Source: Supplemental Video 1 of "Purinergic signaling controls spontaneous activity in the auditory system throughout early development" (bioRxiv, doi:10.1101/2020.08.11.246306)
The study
The authors examine spontaneous activity in the mouse cochlea and auditory brain from late embryonic stages to hearing onset, and test what the purinergic receptor P2RY1 does in it.

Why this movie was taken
It is a comparison across ages of the inner supporting cells, looking for spontaneous cell shrinkage (crenation). Apical pieces of cochlea, acutely isolated, are filmed by transmitted light (DIC, 40x objective, 32-34°C). There is no fluorescent marker; grey levels show optical relief only. Four panels: E16 (top left), P0 (top right), P7 (bottom left), P11 (bottom right). The opening frame labels the inner supporting cells below a dotted line; the outlined cell shapes above it are unlabelled, presumably inner hair cells. These overlays are drawings. A label at the top right of each panel gives the treatment: MRS2500 (1 µM, a selective P2RY1 antagonist) when applied, later 'Washout'. A clock in seconds is printed at the bottom (2096 s in the last frame). Genotype, frame interval and scale are not given.

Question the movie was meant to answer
Do the supporting cells change shape spontaneously at each age, where, and does MRS2500 or its washout make any difference?

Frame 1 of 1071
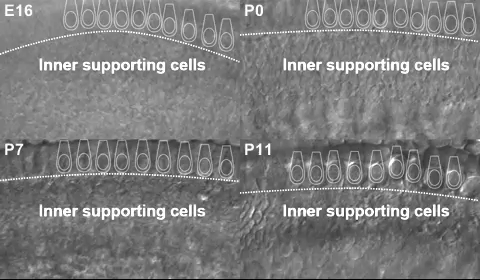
The tissue is the inner edge of the developing organ of Corti at four ages. Inner supporting cells, most of them the columnar cells of Kölliker's organ, pack the side below the dotted line, next to a single row of presumed inner hair cells whose shapes are drawn in.

Other work on the postnatal cochlea shows that these supporting cells spontaneously release ATP, which acts on their own P2RY1 receptors. The receptors raise calcium through Gq and IP3, calcium opens TMEM16A chloride channels, and chloride leaves with potassium. Water follows, so the cells shrink (crenate) and widen the spaces between them, while the expelled potassium depolarises nearby hair cells before hearing begins. Blocking P2RY1 with MRS2500 will test how far shape changes depend on this receptor at each age.

No drug label is present yet, so this is the untreated starting state. The E16 epithelium has smooth, fine relief with few distinct cell borders, whereas P0 shows more cell-scale texture. P7 is coarsely granular, and at P11 some supporting cells have clear outlines and relief is strong around the hair cells. Focal depth could contribute to these differences. A single frame cannot reveal crenation, because shrinkage is a change over time.

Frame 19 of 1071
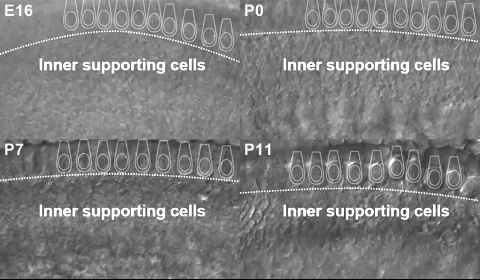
None of the supporting cells at any age visibly changed shape over this interval. Cell borders and the texture of Kölliker's organ stay in place at E16, P0 and P7, and the outlined supporting cells at P11 keep their form, with no gap opening between neighbours.

This is not good evidence that the cells are quiet. The timer has not appeared and the labels are still up, so this may be a held title image with little or no experimental time passing. Even if it is live recording, it may be too short to catch a crenation: in other work on the postnatal cochlea these events are intermittent and local, because each depends on a supporting cell releasing ATP, and the shrinkage then takes seconds to develop and reverse. The comparison between ages therefore remains open, as does any role for P2RY1, since no drug label is shown yet.

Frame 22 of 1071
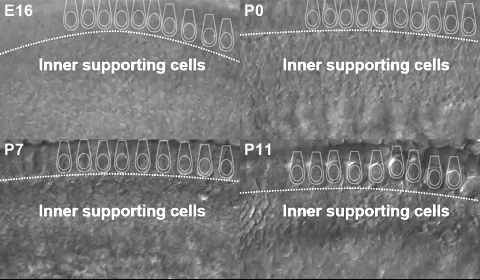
The supporting cells again show no change of shape at any age. The fine relief at E16, the cell-scale texture at P0, the granular surface of Kölliker's organ at P7 and the outlined cells at P11 all keep their form and position, and no space opens between neighbours beside the hair cells.

Even fine detail in the E16 and P7 tissue is unchanged, and the labels are still up with no clock running. This strengthens the earlier suspicion that this is a held opening image, so probably no biological time has passed. The stillness therefore says nothing about whether these cells are releasing ATP, activating P2RY1 or losing water. It serves only as the untreated reference shape against which any later shrinkage and recovery can be judged.

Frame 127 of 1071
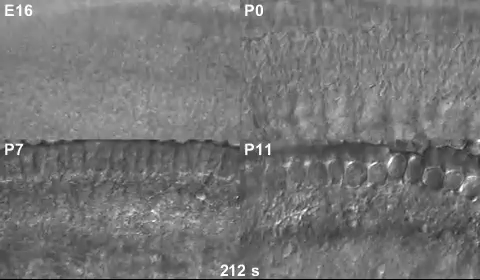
The supporting cells at P7 and P11 crenate spontaneously and repeatedly before any drug. At P11, a group at one end of the row is already crenated at 4 s and relaxes by about 24 s. Its neighbours roughen at 16-36 s, a patch nearer the middle at about 76-100 s, and the end group again at about 88-130 s. Mid-row cells follow at about 140 s, and two separate patches at about 176 s. The order skips back and forth, so separate sites probably fire in turn rather than one wave travelling along the row, as expected if ATP is released locally and intermittently. The clear outlines at P11 that I took as resting structure were probably cells already crenated.

At P7, a broad group in mid-Kölliker's organ roughens at about 116 s and fades over the next 30-40 s. A second group, further along, is smooth at 204 s and at full contrast by 212 s, while the presumed hair-cell row stays in place. That local change argues against a focus shift and fits crenation, in which cells lose water within seconds and the spaces between them widen.

P0 shows only subtle border changes, and E16 no convincing shrinkage. Dependence on P2RY1 is still untested.

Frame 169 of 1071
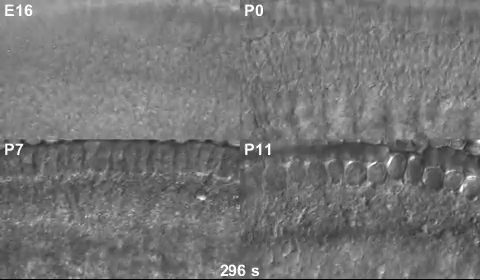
The supporting cells at P7 and P11 recover from one round of shrinkage and enter another, so crenation here is reversible and recurrent. At P7, the coarse relief in Kölliker's organ loses half its contrast in about 20 s and is smooth by about 252 s. Fainter, more diffuse patches roughen at about 268-280 s, offset along the row, and are already fading at 296 s. Calcium has probably fallen, closing TMEM16A channels and letting the cells regain ions and water over tens of seconds.

At P11, as the group near one end subsides, cells at the opposite end of the row roughen at about 216 s, and a patch between the two at about 224 s, then both smooth. The first site crenates again around 256-280 s and has mostly relaxed by 296 s. Sites several cells apart thus fire independently, with smooth tissue left between them.

The presumed hair cells keep their shape. E16 shows no convincing shrinkage and P0 at most subtle border changes. All this is still before any drug, so it sets the baseline for MRS2500.

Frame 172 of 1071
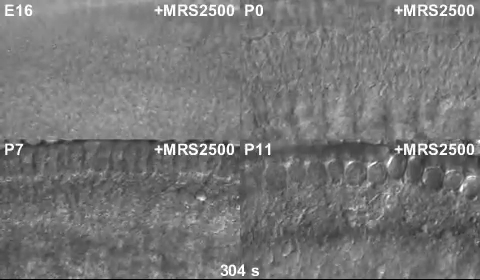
The supporting cells at P7 and P11 are still crenating as MRS2500 is first applied, so the block has not yet taken hold. At P11, a patch beside the hair cells, a few hair cells wide, is only faintly roughened at 300 s, but by 304 s sharp ridges and clefts cross it. At P7, a local group in Kölliker's organ roughens by 300 s and is still rough at 304 s. Shrinkage therefore develops within seconds, faster than the tens of seconds recovery took earlier, as expected if chloride channels open abruptly and water follows the ions out.

These events do not show that crenation is independent of P2RY1. The label appeared only at about 300 s, and the antagonist probably needs time to reach the tissue; receptors activated just before would also have calcium already raised.

The presumed P11 hair cells hold their shape. E16 and P0 show no clear shrinkage.

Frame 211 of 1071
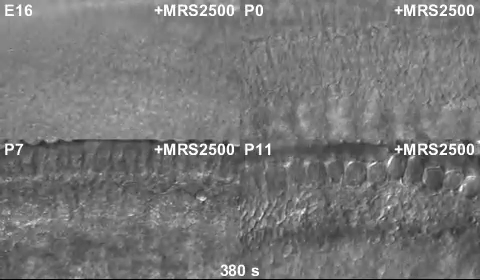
The supporting cells at P7 and P11 go on starting new crenations for 80 s after the MRS2500 label appeared. At P11, the patch crenated at 304 s relaxes by about 320 s while a neighbouring group develops sharp clefts, strongest around 320-336 s. As that group subsides, cells at one end of the row shrink from about 348 s and again, more strongly, from 368 s. The patch first crenated at 304 s also re-opens strongly by 376 s, and the second group more weakly. At P7, Kölliker's organ smooths by about 328 s, then a small group roughens at about 356-368 s and a stronger one, toward one end, at 372-380 s.

Calcium already raised when the label appeared, which I suggested earlier, cannot explain these late events. Probably the antagonist has not yet reached an effective concentration at the receptors; partial P2RY1 independence remains possible, and only longer exposure can separate the two.

The presumed P11 hair cells keep their outlines. E16 shows no clear shrinkage. The P0 tissue changes abruptly at about 332 s, but across its whole width and in a single step, so this is a refocus rather than crenation; no local P0 group shrinks.

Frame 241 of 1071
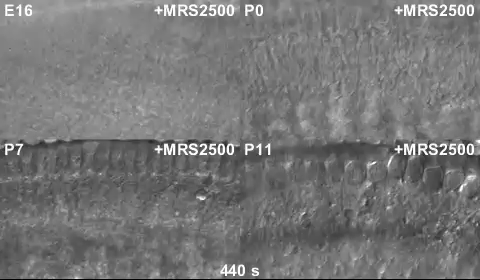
The supporting cells at P7 and P11 now mostly recover, with fewer new crenations, which may be the first sign of P2RY1 block. At P7, the groups rough at 380 s fade by about 404 s, and no clear new group appears in Kölliker's organ by 440 s. That pause is no longer than the gap around 316-356 s, so it could still be chance.

At P11, the large crenated patch at one end of the row relaxes and is almost smooth by about 412 s, consistent with the cells regaining ions and water once their chloride channels close. The patch further along is still subsiding when cells beside it roughen at about 408-424 s, and these fade in turn by 440 s. At 440 s a small group at the far end of the row shows sharp clefts, although image detail refreshes in every panel then, so this event is less certain. Some release and receptor signalling probably persists 140 s after the label appeared, or part of the shrinkage does not need P2RY1.

E16 and P0 show no clear shrinkage.

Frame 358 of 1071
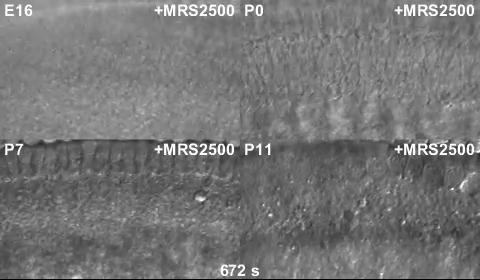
The supporting cells at P7 and P11 have now almost stopped crenating, as expected if MRS2500 has reached the tissue and blocked P2RY1. At P11, the far-end group from 440 s relaxes and one more patch, nearer the middle of the row, opens sharp clefts at about 472 s. That local exchange makes the uncertain 440 s event probably real. The 472 s patch fades within about 20 s, a few sharp clefts toward the other end linger to about 530 s, and no new group follows by 672 s, leaving only stationary bright specks. Kölliker's organ at P7 shows no distinct group throughout, a pause now far longer than its earlier gaps, so chance is less likely. ATP release may well continue, but without P2RY1 it would not open TMEM16A.

The presumed P11 hair cells gradually lose their distinct outlines. In other work, P2RY1 block makes supporting cells swell and narrows the extracellular space around inner hair cells [PMC7015667]; that could contribute, but slow focus drift may explain it equally well.

E16 and P0 show no clear shrinkage. Washout must show whether the silence is reversible.

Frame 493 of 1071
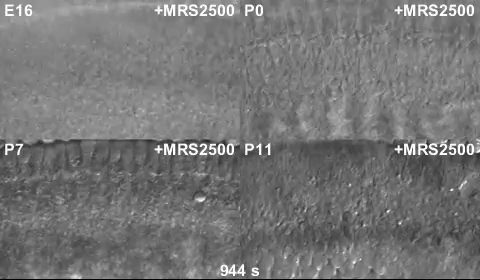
The supporting cells at P7 and P11 stay silent for another 270 s, so the block of crenation is sustained and no longer looks like a long gap between events. Before the drug, groups roughened and recovered within tens of seconds. Now no local group of cells shows that cycle, although a small, brief event could be missed. ATP release may continue, but with P2RY1 occupied it probably no longer raises calcium enough to open TMEM16A and draw water out.

What remains is slow and diffuse. At P11, hair-cell outlines blur further and fine relief shifts across the epithelium, with more bright specks on the side away from the hair cells by 944 s. At P7, texture beside the hair-cell row coarsens gradually. Focus drift is the likeliest cause, because structures far from the hair cells change too; slow swelling under P2RY1 block could contribute.

E16 shows no shrinkage. At P0, borders change only slightly and slowly, so these ages give no clear shrinkage for MRS2500 to block. That does not mean the receptor is silent: in the same study's calcium imaging, P0 supporting cells show calcium events that stop under MRS2500.

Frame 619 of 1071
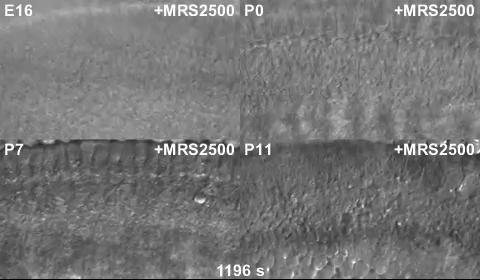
The supporting cells at P7 and P11 remain free of clear crenation through 1196 s, almost 15 minutes after MRS2500 was applied. No local group roughens into clefts and relaxes over tens of seconds, as groups did before the block. The occupied P2RY1 receptors are probably still keeping released ATP from raising calcium enough to open TMEM16A, although this movie shows neither ATP nor calcium.

Slow remodelling or drift continues instead. At P11, cells on the side away from the hair cells gain rounded outlines, clearest at 1196 s. At P7, fine oblique relief beside the hair-cell row sharpens and persists. Gradual swelling of supporting cells could contribute, but a changing focal plane is at least as likely, since broad shading also fades at P0, where there is no clear crenation.

E16 shows no shrinkage. Only recovery on washout can separate a reversible block from activity simply running down in the isolated tissue.

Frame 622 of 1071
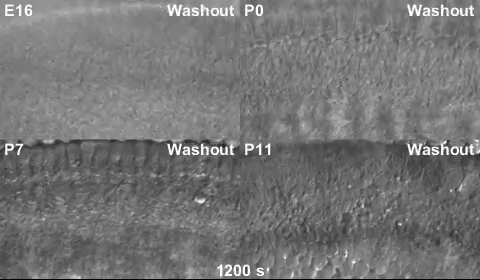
The supporting cells are still quiet at P7 and P11 as washout of MRS2500 begins at 1200 s, so the block persists. Over these few seconds no group of cells roughens into clefts: the oblique relief beside the P7 hair-cell row and the rounded outlines at P11 keep their form, and E16 and P0 are likewise unchanged.

Immediate recovery would not be expected. New crenations went on starting for roughly 80 s at P7 and 170 s at P11 after the drug label appeared, and leaving is probably slower than arriving, because antagonist must diffuse out of the tissue and come off P2RY1, which MRS2500 binds tightly. Until enough receptors are free, released ATP should still fail to raise the calcium that opens TMEM16A.

This moment is therefore the baseline for the reversal test. Local shrinkage returning at P7 and P11 would favour a reversible P2RY1 block; continued silence could mean either retained drug or tissue run-down.

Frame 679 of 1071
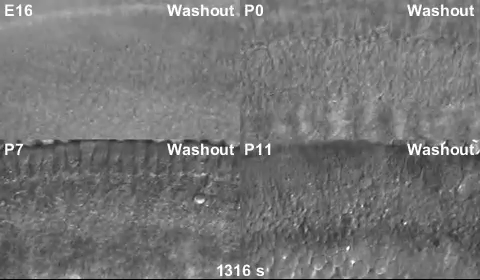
The supporting cells at P7 and P11 are still not clearly crenating about two minutes into washout, so the block outlasts the change of solution. No group opens sharp clefts and relaxes again. At P11, fine relief softens in places by 1280-1316 s and the bright edges of the rounded cells away from the hair cells shift slightly. At P7, the oblique relief beside the hair-cell row stays in place. These changes are diffuse and do not reverse, unlike local water loss, and slow drift or gradual settling of the tissue explains them better.

Before the drug, P11 never went a full minute without a new event, so at this age enough P2RY1 probably remains occupied to keep released ATP from triggering TMEM16A-driven shrinkage. P7 fired less often, with gaps of up to about 110 s between clear groups, so two quiet minutes there say less. This is still too short to tell slow unbinding of the antagonist from run-down of the tissue.

E16 and P0 show no clear shrinkage either, as before the drug, so they cannot reveal recovery yet.

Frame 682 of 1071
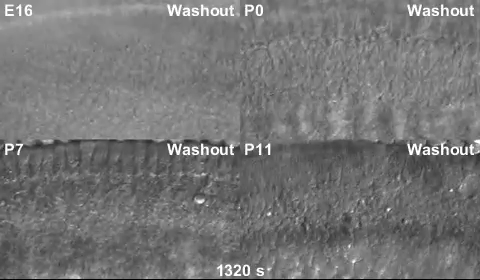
The supporting cells show no sign of renewed crenation at 1320 s, two minutes into washout. The P11 tissue does change abruptly, but across its whole width at once: the rounded cells away from the hair cells lose their outlines, coarse relief nearer the row becomes finer, and new bright specks appear, all within about 4 s. Crenation before the drug instead began in a local patch of cells, which opened sharp clefts while neighbours stayed smooth. Here no such patch forms, so a jump in focal plane, probably a refocus, is the better explanation.

That also weakens the earlier suggestion that swelling under P2RY1 block gave these P11 cells rounded outlines, since outlines lost this quickly probably depended mostly on focus. Later P11 shape changes should be judged against this new view.

E16, P0 and P7 do not visibly change, so reversibility of the block remains untested.

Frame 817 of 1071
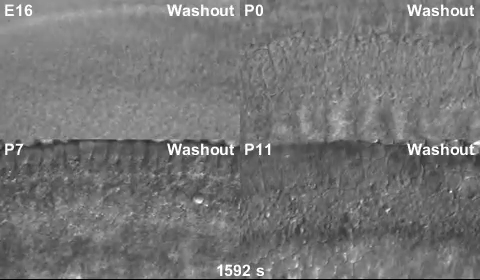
The supporting cells at P7 resume crenating about three and a half minutes into washout, the first sign that the block is reversible. A group toward one end of Kölliker's organ roughens between 1412 and 1416 s while cells further along stay smooth. As it fades, a second group at the opposite end roughens at about 1432-1436 s, and both have largely smoothed by about 1480 s. The presumed hair-cell row keeps its form, and only parts of the tissue change, so refocusing is an unlikely cause. Opening within seconds and relaxing over tens of seconds matches the events before the drug, though the relief is fainter. Enough MRS2500 has probably left P2RY1 for released ATP to open TMEM16A in some cells.

By 1588-1592 s patches in mid-Kölliker's organ turn granular again, probably another weak event, although they have not yet relaxed.

The P11 cells stay quiet. Thin cell outlines emerge gradually beside and away from the hair cells, but no local group opens clefts, so drug retention or run-down remains possible in that preparation. With one piece of tissue per age, the earlier return at P7 need not be an effect of age.

P0 borders near the hair cells sharpen slightly; E16 shows no shrinkage.

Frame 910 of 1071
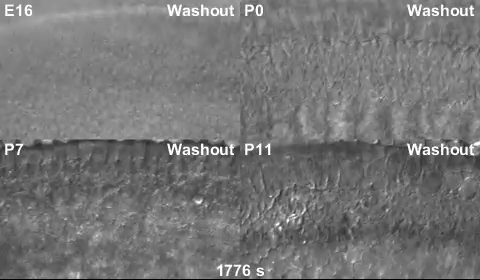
The supporting cells at P11 are crenating again about seven to ten minutes into washout, as P7 activity continues, which favours a reversible P2RY1 block over run-down of the tissue. The first P11 sign is a bright slit that opens beside a presumed hair cell at about 1620-1632 s and closes by about 1696 s, probably where a supporting cell wrapping it shrinks. A long cleft then appears among cells near one end of the row at about 1728 s, and the group opens many sharp clefts at 1764-1776 s while cells further along stay much smoother, so refocusing is an unlikely cause. Probably enough MRS2500 has left the receptors for released ATP to raise calcium, open TMEM16A and draw water out of these cells.

At P7, the granular relief of 1592 s fades, which fits a brief crenation. One patch of Kölliker's organ coarsens at about 1616 s and smooths by 1640 s. A stronger one, toward the other end, roughens at 1728-1732 s and fades by about 1760 s, and a broad mid-organ group follows at 1768-1772 s.

E16 shows no shrinkage, and P0 only slight border changes, with no clear local group.

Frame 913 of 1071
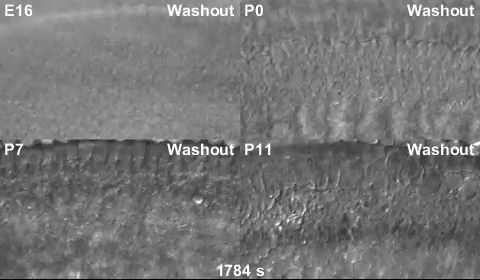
The P11 supporting cells remain crenated, with no sign yet that they are regaining water. The clefts in the active group keep their positions and almost their full contrast from 1776 to 1784 s, including the long cleft that curves through the patch and the slits running up between the presumed hair cells. The patch still occupies the same end of the row, and cells further along stay smoother. Earlier P11 events opened within seconds and lost half their contrast over roughly 10-25 s, so this group should relax over the next tens of seconds as calcium falls and TMEM16A closes; a slower decline would suggest continued ATP release or calcium.

At P7, granular relief in mid-Kölliker's organ softens slightly, which is probably the tail of the event that began at about 1768 s. E16 is unchanged at the same moment, so the change is confined to the tissue that was active.

E16 and P0 show no shrinkage.

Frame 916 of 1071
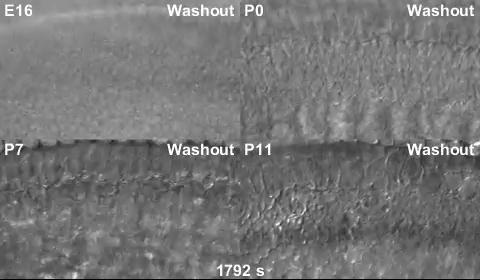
The P7 tissue changes across its whole width within about 4 s, between 1788 and 1792 s, which is probably a refocus rather than shrinkage. The granular relief over Kölliker's organ disappears, a sharp line of cell contacts appears along the hair-cell border, and a bright particle blurs at the same moment. Crenation instead opens clefts in one group of cells while neighbours stay smooth.

This supports focus drift as the main cause of the slow P7 coarsening under MRS2500. It also suggests that P7 events in washout may have looked weak partly because the cells were out of focus. It does not undo them, because each changed only part of the tissue and then faded. Later P7 events must be judged from this new view.

P11 supporting cells stay crenated in the same patch, with little change in their clefts, so the relaxation I predicted has barely advanced. They are the stronger evidence for reversible P2RY1 block. E16 and P0 show no shrinkage.

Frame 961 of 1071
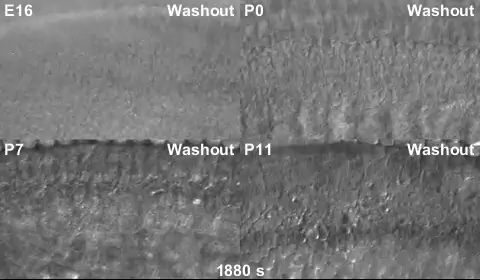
The P11 supporting cells complete a cycle of shrinkage and recovery, which strengthens the case that MRS2500 block is reversible. The relaxation predicted at 1784 s began by 1804 s, as the clefts dimmed, but the same group shrank again: sharp clefts reopened at 1820 s and were strongest around 1836 s, some reaching into the hair-cell row, probably where supporting cells wrap the hair cells. A second pulse of ATP and calcium probably reopened TMEM16A before the cells had regained their water. The patch then faded through 1848-1864 s and was mostly smooth by 1880 s, again faster to open than to close. Image detail refreshes in all panels near the end, so the last step may look more abrupt than it was.

At P7, the sharp contacts along the hair-cell border gradually break up and soften across the tissue, which fits focus drift better than local crenation. Only faint patches of Kölliker's organ turn granular, at about 1820 and 1864 s, so this stretch adds little to the clearer P7 events earlier in washout.

E16 and P0 show no clear shrinkage.

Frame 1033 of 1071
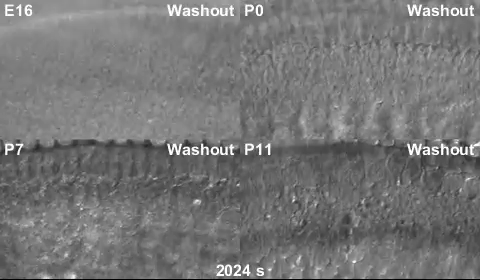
The supporting cells at P11 fire a run of further crenations, and P7 adds another clear one, so the P2RY1 block looks reversible at both ages. At P11, the group near one end is smooth at 1900 s and has sharp clefts by 1908 s; cells further along follow at about 1916-1924 s, so that by 1928 s about half the row is crenated, with some clefts running up between the presumed hair cells. As this fades, part of the first group shrinks again at about 1952 s, probably a fresh pulse of ATP and calcium. The tissue is largely smooth by 2000 s, when a smaller group at the far end, beside the hair cells, roughens slightly. More than one site is therefore active again, as before the drug.

At P7, Kölliker's organ shows only a faint patch at about 1980 s, then one broad group turns coarsely granular at 2020-2024 s. Cells further along stay smoother and the hair-cell border keeps its form, which argues against a refocus. Probably local ATP is again opening TMEM16A through P2RY1, but this patch has yet to relax.

E16 shows no shrinkage, and P0 only slight border changes.

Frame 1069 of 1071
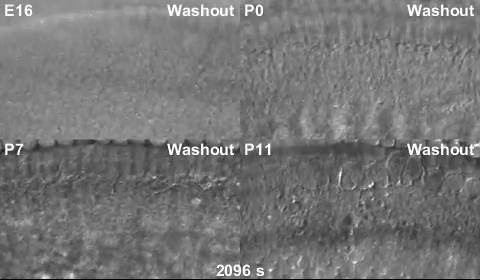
The P7 supporting cells complete another cycle: the patch granular at 2024 s softens through 2036-2048 s and is much smoother by about 2060-2072 s. As it relaxes, cells further along the row roughen at about 2048-2060 s, then partly fade by 2096 s. The hair-cell border stays sharp meanwhile, so local shrinkage and recovery fit better than refocusing, and this view in better focus confirms that P2RY1 block is reversible at P7.

At P11, small clefts beside the hair cells come and go at about 2036-2048 s. Between 2092 and 2096 s a broader group opens bright gaps, outlining several presumed hair cells, probably as the supporting cells wrapping them lose water. The rest of the tissue does not change, so this is not a refocus. The hair-cell outlines lost under MRS2500 may therefore have depended partly on such shrinkage, though the refocus at 1320 s complicates that comparison.

E16 shows no shrinkage. P0 borders change slightly without a clear local group. Clear, MRS2500-sensitive crenation is thus confined here to P7 and P11; ATP, calcium and TMEM16A remain inferred.

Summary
Inner supporting cells lose water and shrink in local groups, opening clefts between neighbours, then recover. In other work on the postnatal cochlea, released ATP activates P2RY1, calcium rises, TMEM16A opens, chloride and potassium leave, and water follows [PMC7015667]. This movie shows only the shape changes.

Before the drug, supporting cells crenated repeatedly at changing sites: at P11 from the first running moment (4 s), less than a minute apart, and at P7 from about 116 s. Clefts opened in roughly 4-15 s and lost half their contrast over about 10-40 s. MRS2500 appeared at about 300 s. New events went on starting until about 380 s at P7 and 472 s at P11, then none were clear up to washout at 1200 s. P7 cells crenated again from about 1416 s, P11 cells from about 1624 s beside a hair cell and strongly from 1728-1776 s, and both continued to the end. E16 showed no shrinkage, and P0 only slight border changes.

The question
The movie answers this partly. Supporting cells clearly change shape spontaneously at P11 and, more subtly, at P7: in Kölliker's organ at P7, and beside and probably around the hair cells at P11. Small events at P0, or events outside the focal plane at E16, cannot be excluded.

MRS2500 is followed by loss of crenation, and washout by its return after about 3.5 minutes at P7 and 7 minutes at P11. Frame 172 shows P11 crenation before block, frame 619 the silence, and frames 733 (P7), 910 and 1069 recovery. This supports dependence on P2RY1. However, refocusing (about 332 s at P0, 1320 s at P11, 1792 s at P7), one preparation shown per age and no vehicle control limit the conclusion.

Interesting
1. P0 supporting cells do not clearly shrink, yet the same study's calcium movie at P0 shows supporting-cell calcium events that stop under MRS2500. P2RY1 signalling may thus come before the ability to crenate, with TMEM16A, water permeability or tissue stiffness maturing later. Confidence is moderate for the mismatch, low for its cause. Test: image calcium and cell volume together at P0 and P7, and apply a P2RY1 agonist at P0.

2. P11 hair-cell outlines blur under MRS2500, slits beside hair cells reopen from about 1624 s, and gaps outline several cells at 2096 s. Supporting cells around the hair cells may set the extracellular space, and so how fast expelled potassium is cleared. Confidence is low to moderate, because focus changed. Test: extracellular dye with z-stacks, plus hair-cell recordings.

3. Clefts open faster than they close, and P11 groups shrank again at 1820 and 1952 s before fully recovering. Channel opening may set the onset, while slower ion and water uptake sets recovery. Confidence is moderate for the asymmetry, low for the mechanism. Test: image calcium and cell volume together, and block TMEM16A or chloride uptake through NKCC1.

